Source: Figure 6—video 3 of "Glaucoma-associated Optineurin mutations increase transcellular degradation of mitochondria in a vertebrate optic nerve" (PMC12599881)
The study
The authors live-image optic nerves of anaesthetised Xenopus laevis tadpoles (around stage 48) to ask how human OPTN variants, including glaucoma-associated ones, affect mitochondria and mitophagy proteins in retinal ganglion cell (RGC) axons.

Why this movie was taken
It is a close-up of a focal dystrophy on an RGC axon. A few retinal precursor cells were transplanted into host embryos so that only sparse axons are labelled; expression was induced with doxycycline. Green: EGFP-LC3b, an autophagosome marker that also fills the axon cytoplasm and serves as the axon label. Red: mCherry-tagged human OPTN carrying the glaucoma-associated M98K mutation. Single panel, spinning-disk confocal, cropped and registered from repeated z-scans. Scale bar 1 µm. No clock is printed; the methods give scans every 30 s for 5 min or every 2 min for 10 min, and which applies here is not stated outright (the text suggests 30 s). How movie frames map to scans is also unclear.

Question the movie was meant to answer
Do the position, shape and OPTN and LC3b signals of the dystrophy change over time relative to the axon, and if so how?

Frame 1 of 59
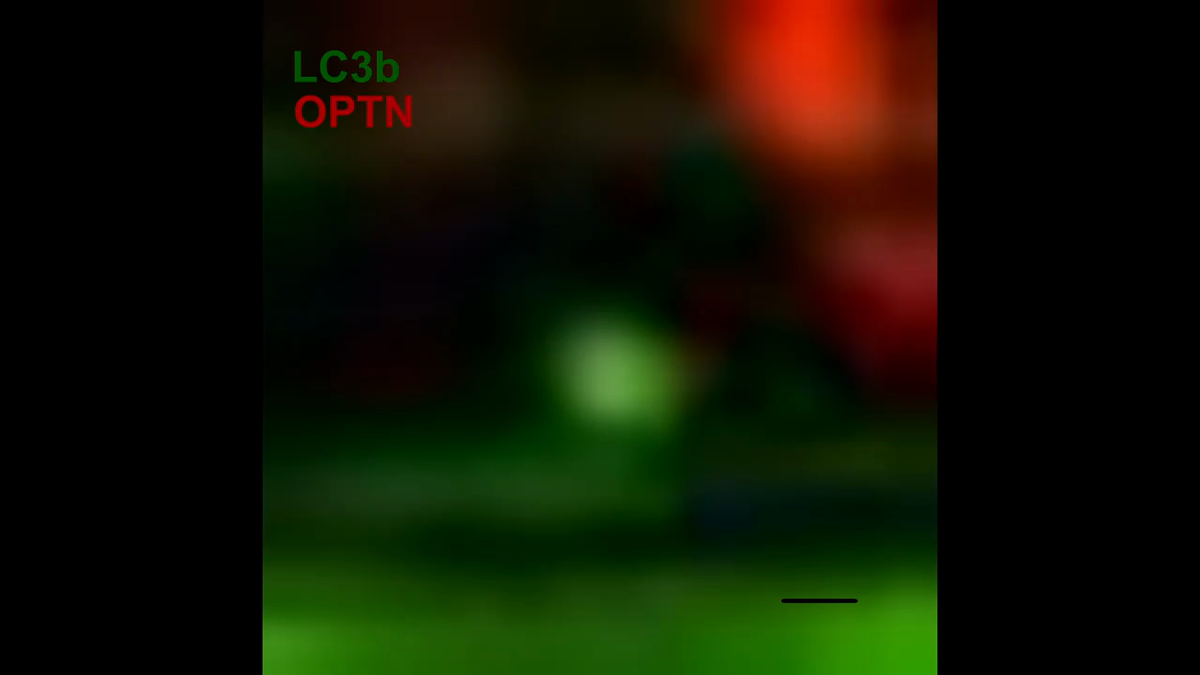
Retinal ganglion cell axons carry visual signals through the optic nerve and must maintain mitochondria far from the cell body. OPTN is an autophagy receptor: in other cells it links damaged mitochondria to LC3-bearing membrane, so the cargo is enclosed and degraded (PMC6345886). In cultured neurons autophagosomes that form in distal axons travel back toward the soma (PMC5235353), but in the optic nerve some axonal mitochondria are instead shed in axonal evulsions and taken up by astrocytes (PMC9775504). Here the axon expresses human M98K OPTN, a glaucoma-associated variant that drives extra autophagosome formation in a retinal cell line (PMC4574030), and the movie tests whether material gathered at a focal swelling stays with the axon.

At the start, the LC3b label fills a broad axon shaft, with a fainter parallel strand beside it that could be a thin process or part of the same axon. A compact LC3b-rich body, about 1.5 µm across, sits just off this strand, joined to it by dim signal; it is probably the dystrophy or a protrusion from it. Relative to LC3b, its OPTN signal is about twice the shaft's, so it probably already holds some OPTN. The strongest OPTN lies several micrometres from the shaft, with little LC3b. It may be already separated material, or belong to axon outside the crop; one frame cannot tell.

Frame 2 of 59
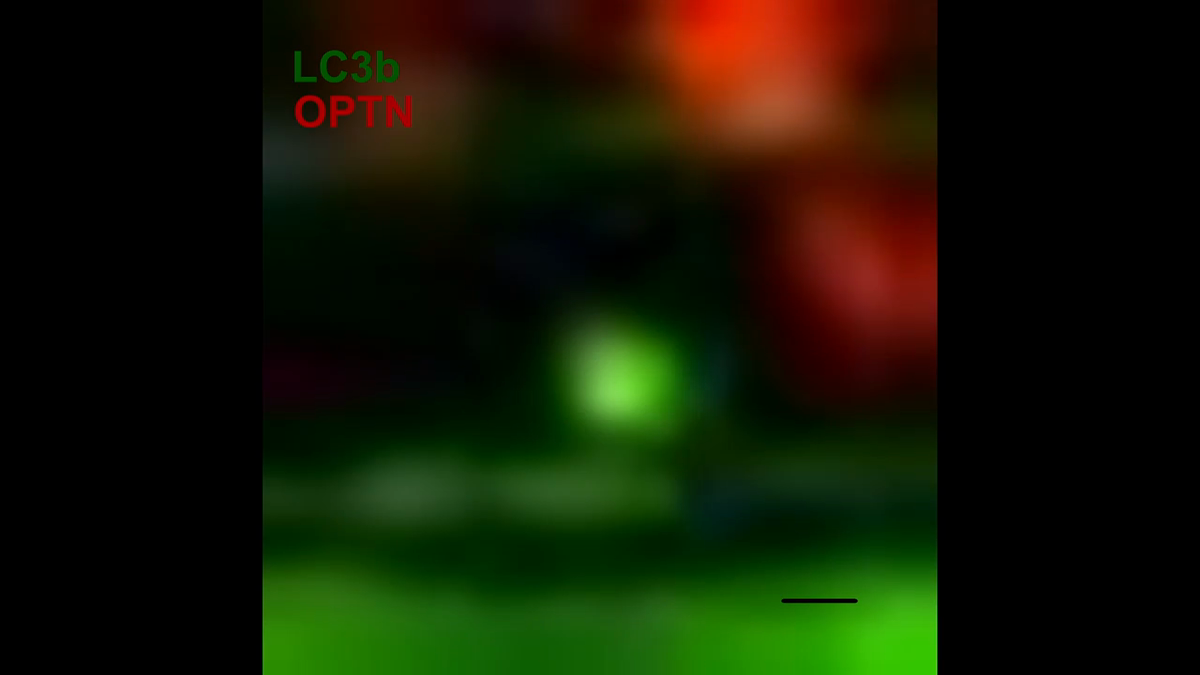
The LC3b-rich body holds its place beside the axon over this interval, while the OPTN-rich material farther out shifts relative to it. The upper OPTN mass moves roughly 0.8 µm along the direction of the axon, and the lower one moves a shorter distance in the same general direction. The axon shaft and compact body barely move, so simple drift of the whole nerve does not explain this. The OPTN material may therefore lie outside this axon, perhaps carried by a neighbouring cell, but a change in depth or reshaping within another axon segment would look similar after one step.

The compact body brightens in LC3b, but so do the shaft and the faint strand, so this is not good evidence of new autophagosome formation. The strand now resolves into two swellings, consistent with a thin, beaded process. LC3b signal between the strand and the body stays about as bright as the strand itself and well above the surroundings, so there is no clear gap. A link is possible, although blur from the two could fill so short a space.

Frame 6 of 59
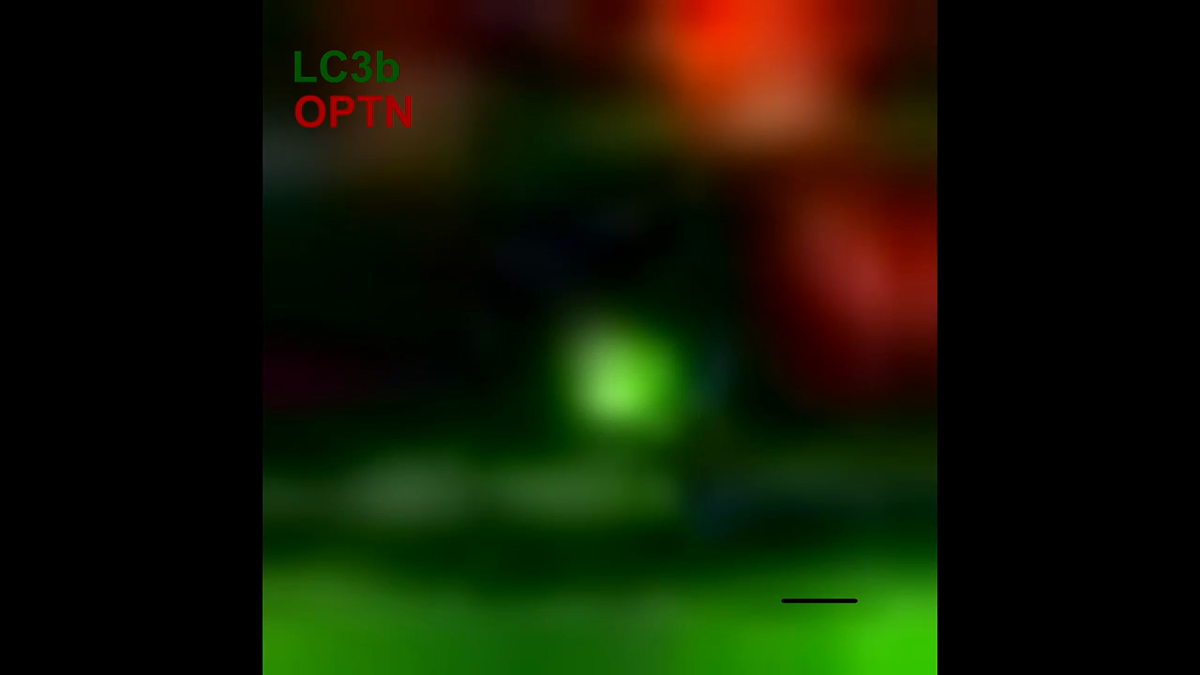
Neither the axon nor the OPTN-rich material changes visibly over this interval. The compact LC3b body, the two swellings on the faint strand and both OPTN masses keep their positions, shapes and brightness, down to their internal texture.

In living axons, some fluctuation in signal would be expected between independent scans, so such an exact match probably means that one z-scan is being held over several movie frames. The stillness is therefore weak evidence that the dystrophy is stable or that OPTN transport has paused. It also suggests that the earlier OPTN shift was a change between two successive scans, possibly 30 s apart, so its speed cannot be judged from the frame count. Whether the compact body is attached to the axon, and which cell holds the outlying OPTN, remain open until the next distinct scan.

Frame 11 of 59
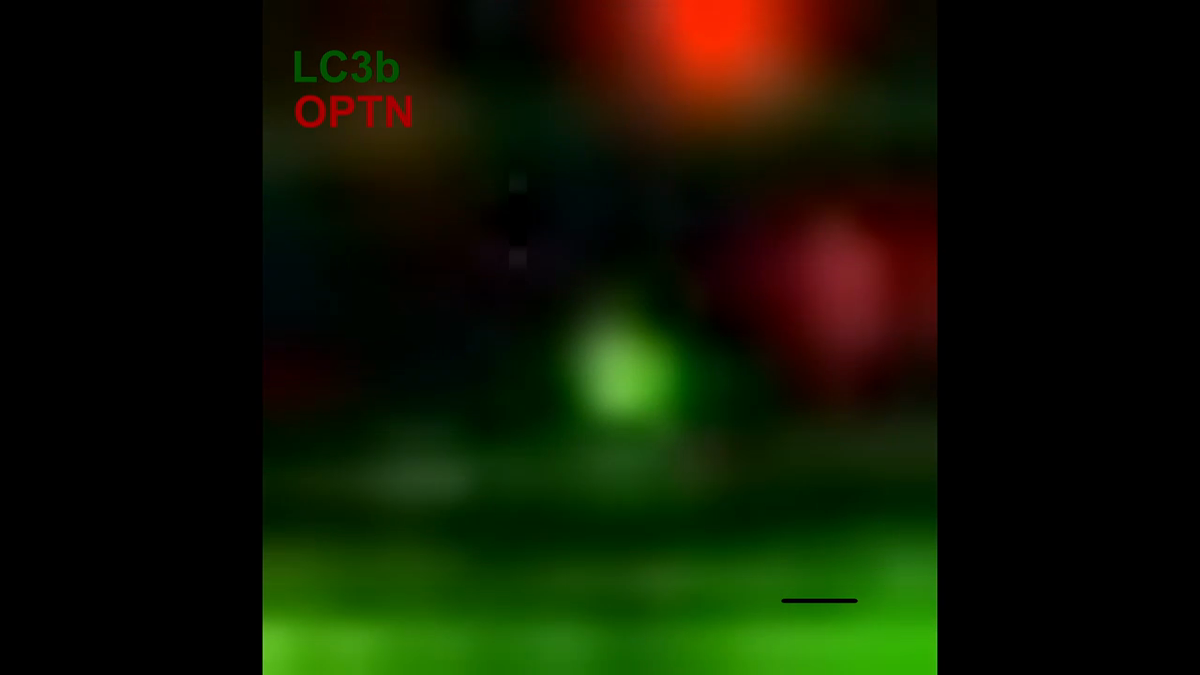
The OPTN-rich material outside the axon both reshapes and creeps on in the same direction as before. The upper mass rounds up, losing the lobe that reached toward the lower one, and moves about 0.4 µm farther along the axon; the dim OPTN signal between them fades. The lower mass becomes a rounder oval and follows by about 0.3 µm. Late endosomes driven by motors average about 0.4 µm per second in cultured cortical axons (PMC5235353), so a few tenths of a micrometre between whole scans is far too slow for sustained motor-driven transport. Slow movement, deformation or rotation of whatever cell holds the OPTN is more likely, and a change of depth could contribute.

The LC3b body stays within about 0.1 µm of its earlier position, slightly dimmer but no smaller, so it is probably held in place. Both swellings on the strand dim by about a fifth, and the one beneath the body is now hard to tell from the body's glow. The shaft's signal redistributes without an overall fall, so LC3b degradation cannot be inferred.

This is a new scan after a hold of about nine frames; if holds are even, 2-min intervals fit better than the 30 s suggested earlier.

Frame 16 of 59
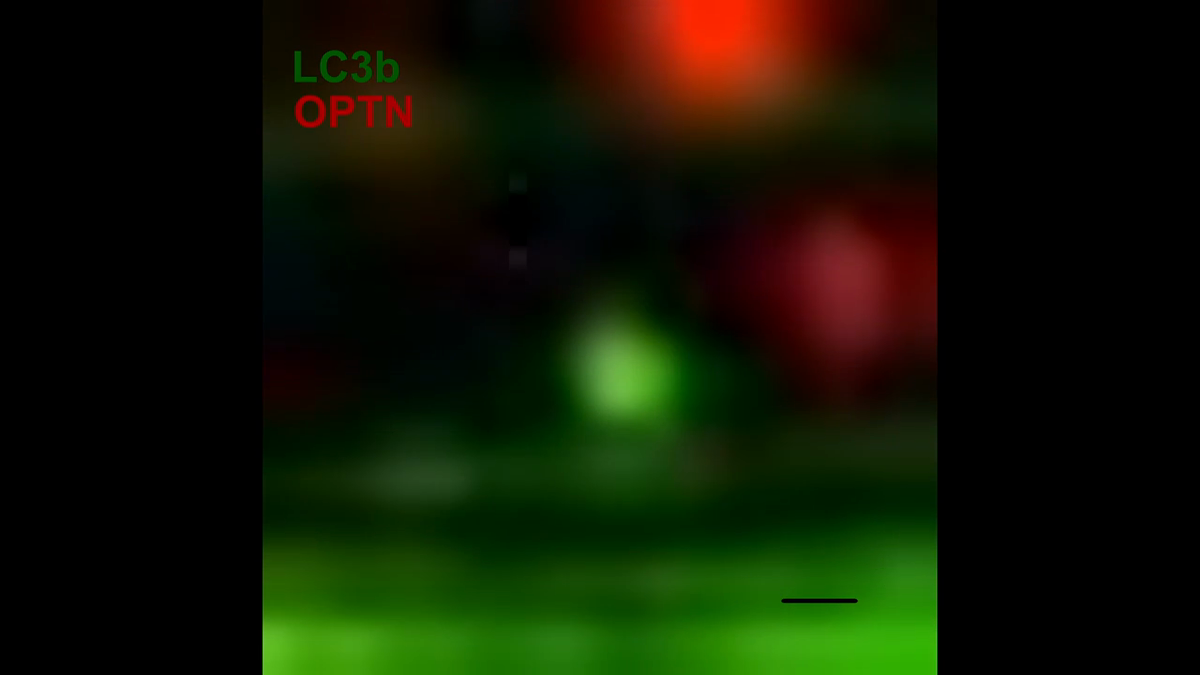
The axon, the LC3b-rich body and the OPTN masses outside the shaft do not visibly change over this interval. The rounded upper OPTN mass, the oval lower one, the dimmed swellings on the strand and the patchy LC3b in the shaft all match the previous frame in position and brightness. As before, this is most likely one z-scan held across frames, so it does not show that OPTN transport has stopped or that the dystrophy is stable.

The hold has now lasted at least six frames. Eleven evenly shown scans would get only about five frames each, so this modestly supports the 2-min schedule, though the mapping remains unconfirmed. If it is right, the earlier reshaping of the OPTN material took place over minutes. The body's attachment to the axon, and which cell holds the OPTN, are still unresolved.

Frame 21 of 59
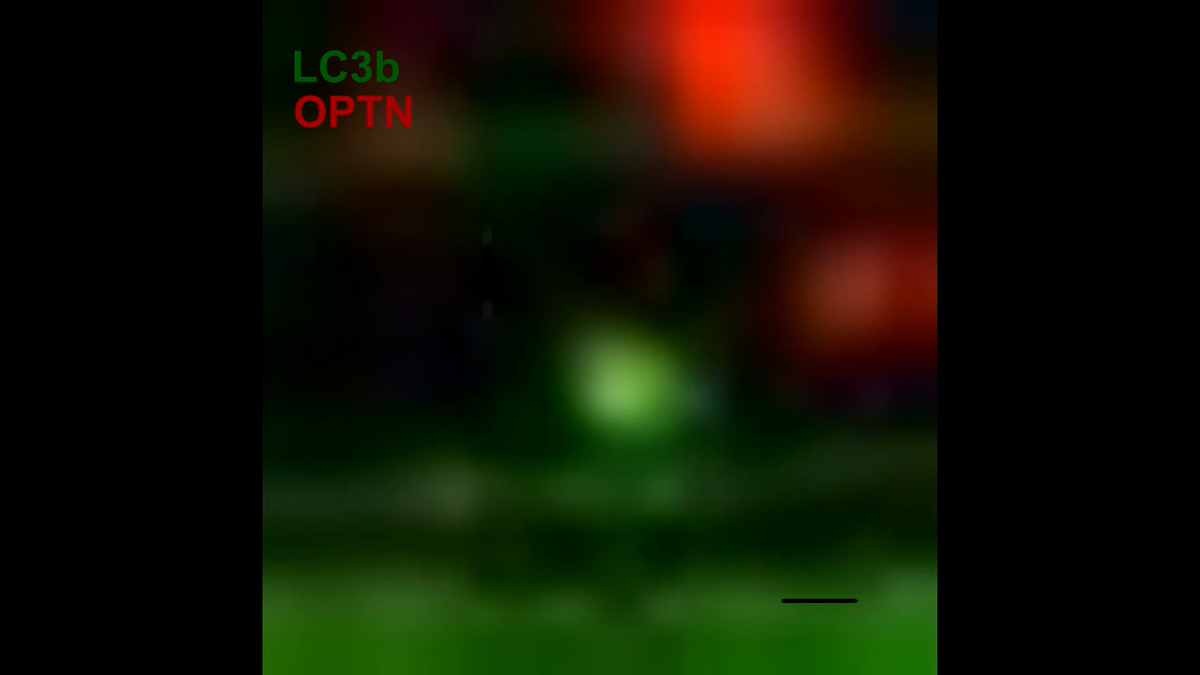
The OPTN-rich material outside the axon changes shape again, and part of the earlier change reverses. The upper mass once more extends a lobe toward the lower one, and faint OPTN signal returns between them, while the lower mass flattens. Both masses also step back by about 0.2–0.3 µm. The rounding at frame 11 was therefore not a lasting step. Reversible deformation, or rotation in and out of the imaged depth, fits better than steady transport or final separation, and the two masses could belong to one irregular structure.

The compact LC3b body and the faint strand both shift about 0.1–0.2 µm toward the shaft, keeping roughly the same spacing. That could reflect a physical link, but small tissue movement or imperfect registration would do the same. The body remains compact and pale, with no sign of release or merging with the axon. The shaft loses about a third of its LC3b signal while the body and strand dim little, so bleaching of the whole field is unlikely. The shaft may have shifted in depth or lost LC3b; one scan cannot separate these.

The new scan's timing again favours 2-min intervals.

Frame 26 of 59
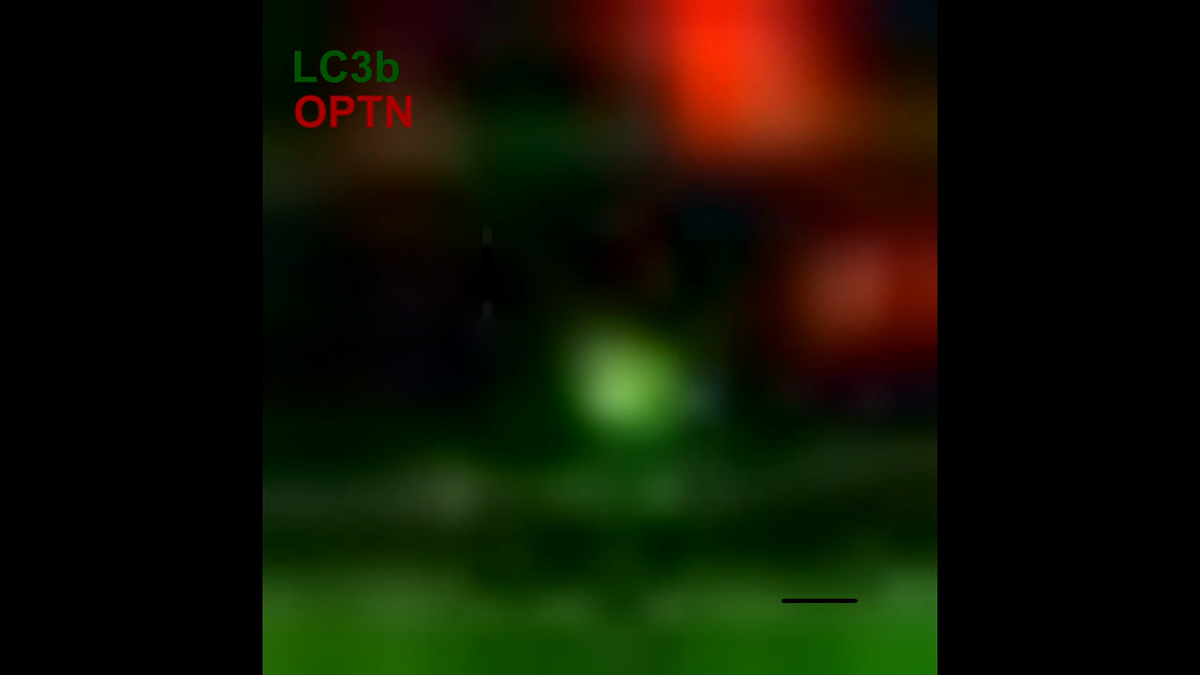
The axon, the compact LC3b body and the OPTN-rich material do not visibly change over this interval. The body keeps its rounded shape and its spacing from the faint strand, and the upper OPTN mass keeps its lobe toward the lower one, with the same dim OPTN between them. This is again most likely one z-scan held across frames, so it adds no evidence that the dystrophy is anchored or that the OPTN has stopped reshaping. The recovered lobe still rests on a single scan.

The body does carry OPTN signal of its own: an OPTN peak coincides with its LC3b, and its OPTN relative to LC3b is about twice that of the shaft, which argues against simple bleed-through from the LC3b label. Its paleness is a separate matter, because overlap of two labels would shift the hue rather than whiten it; an unlisted third label or image processing could add it. OPTN and LC3b may therefore sit on shared cargo inside the body, though blur leaves room for neighbours. Neither shedding from the axon nor a stable attachment has been shown so far.

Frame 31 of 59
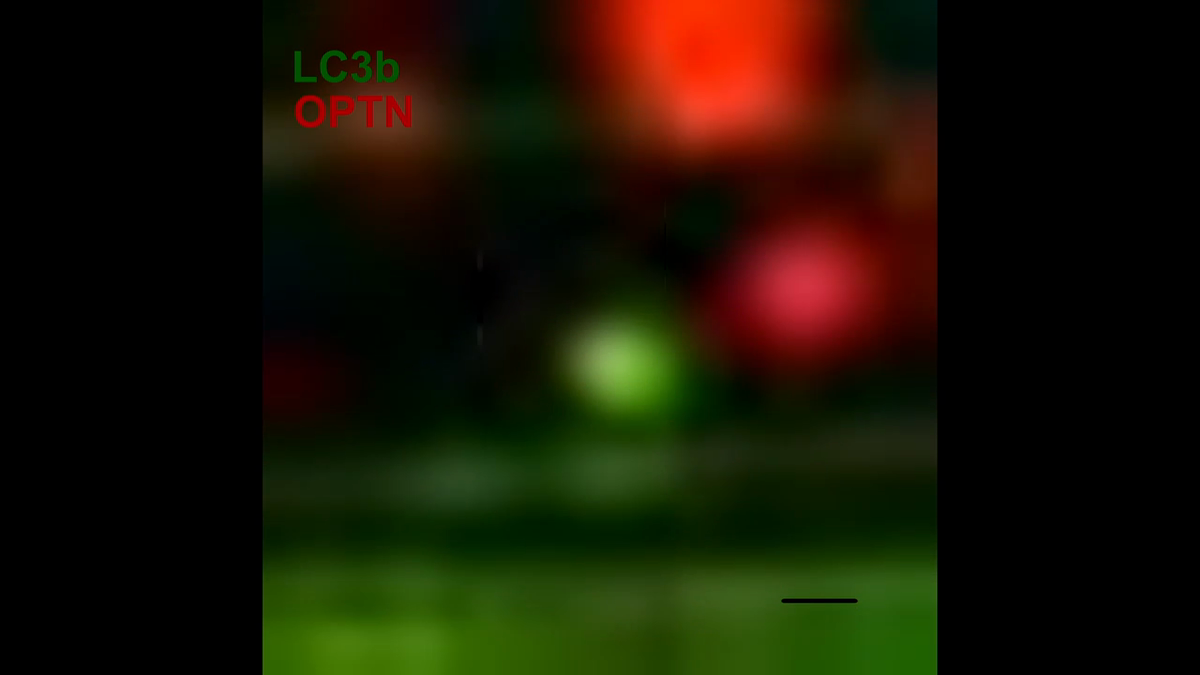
The OPTN-rich material outside the axon changes shape again, and its lower mass now lies nearer the compact LC3b body. That mass becomes larger and about 60% brighter, its centre moving about 0.8 µm along the axon toward the body, while the upper mass broadens and again loses its lobe. A stronger signal could mean OPTN gathering there, but more of the structure entering the imaged depth is at least as likely. The two cores are still about 2.7 µm apart, with their dim fringes meeting between them, so the approach gives no evidence that they are joining on shared cargo, and contact at the edges cannot be judged at this blur.

The LC3b body stays compact and shifts about 0.25 µm away from the shaft. The strand and the shaft's near edge move the same way, undoing the earlier shift, so shared tissue movement or registration explains this better than release. Both swellings on the strand are distinct, which keeps a thin, beaded process plausible. The shaft's LC3b stays near its reduced level.

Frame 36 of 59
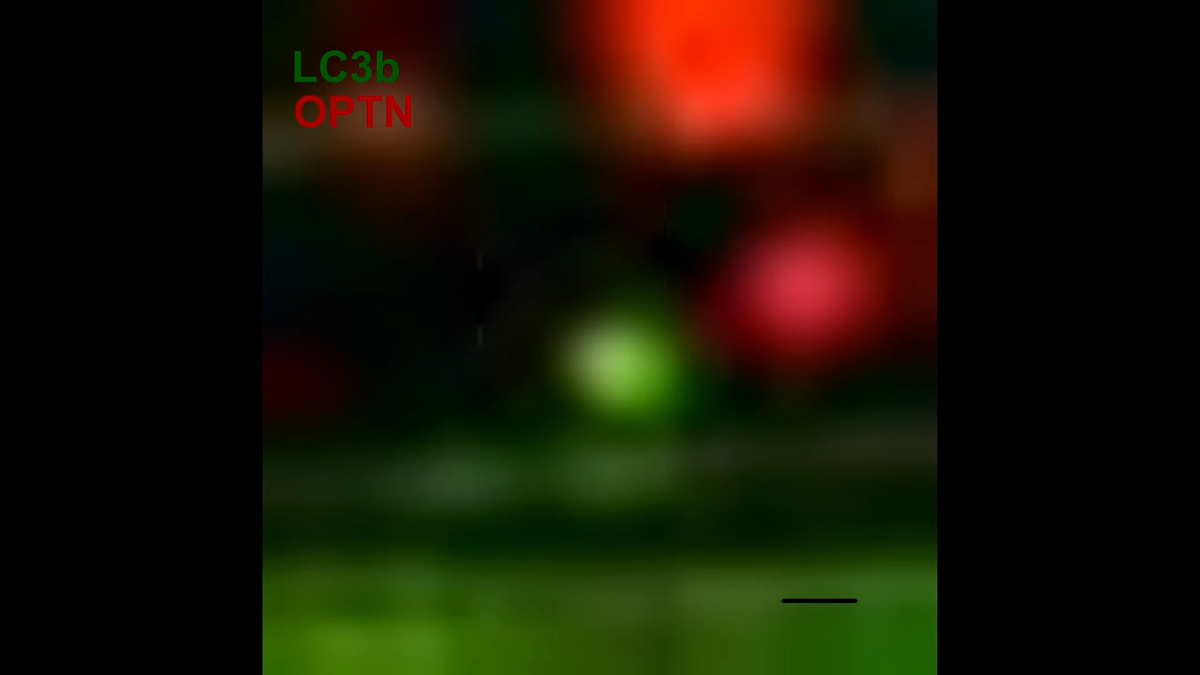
The axon, the compact LC3b body and the OPTN-rich material show no visible change over this interval. The lower OPTN mass keeps its larger, brighter form near the body, the upper mass stays broad and without its lobe, and both swellings on the faint strand remain. As in the earlier holds, this is most likely one z-scan repeated, so the nearer position of the OPTN still rests on a single scan. It cannot yet be called a lasting approach, and the stillness does not show that the dystrophy is anchored.

Two pools of OPTN need to be kept apart here: the modest amount that coincides with the LC3b body, and the much stronger OPTN in the outlying mass. A faint OPTN fringe extends from the mass toward the body, but their cores remain distinct, so this scan gives no sign that the outlying OPTN is joining the body's cargo.

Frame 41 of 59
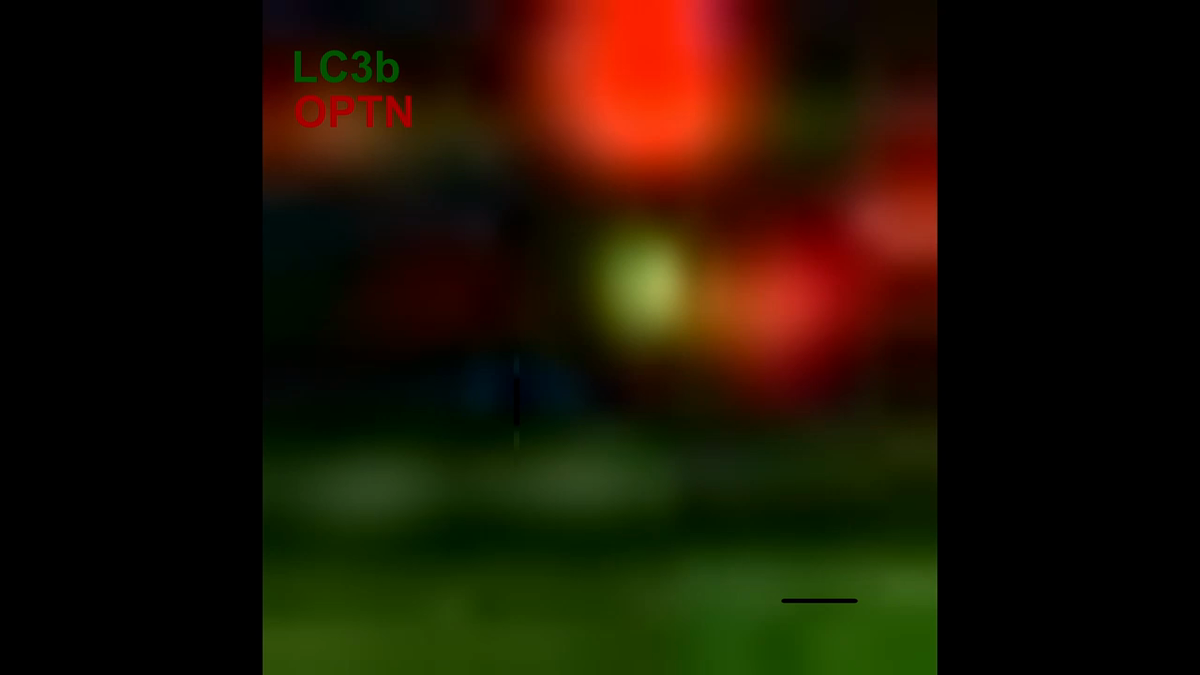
The LC3b-rich body now moves independently of the axon. It sits about 1 µm farther from the shaft, while the faint strand and the shaft's near edge keep their distance from each other. Shared tissue drift or misregistration cannot easily explain this, and it weakens my frame 11 reading that the body was held in place. The LC3b between body and strand, until now about as bright as the strand, falls to the level of the surroundings. That is expected if a link had thinned or broken, or simply because the blurred edges no longer overlap; a fine or out-of-depth tether could remain.

The body now adjoins the lower OPTN mass, with overlapping LC3b and OPTN signal between them. Its own OPTN signal is about a fifth stronger, some of which may be spill from this neighbour. The two could be parts of one shed structure, or cargo inside the same neighbouring cell, but blur could also merge separate objects. The outlying OPTN has spread as well, and the upper mass shifts almost 1 µm along the axon. Shedding is now more plausible, but it rests on one new scan, and the jump came between scans: similar size and LC3b brightness make this likely the same body, without excluding a different one at this depth.

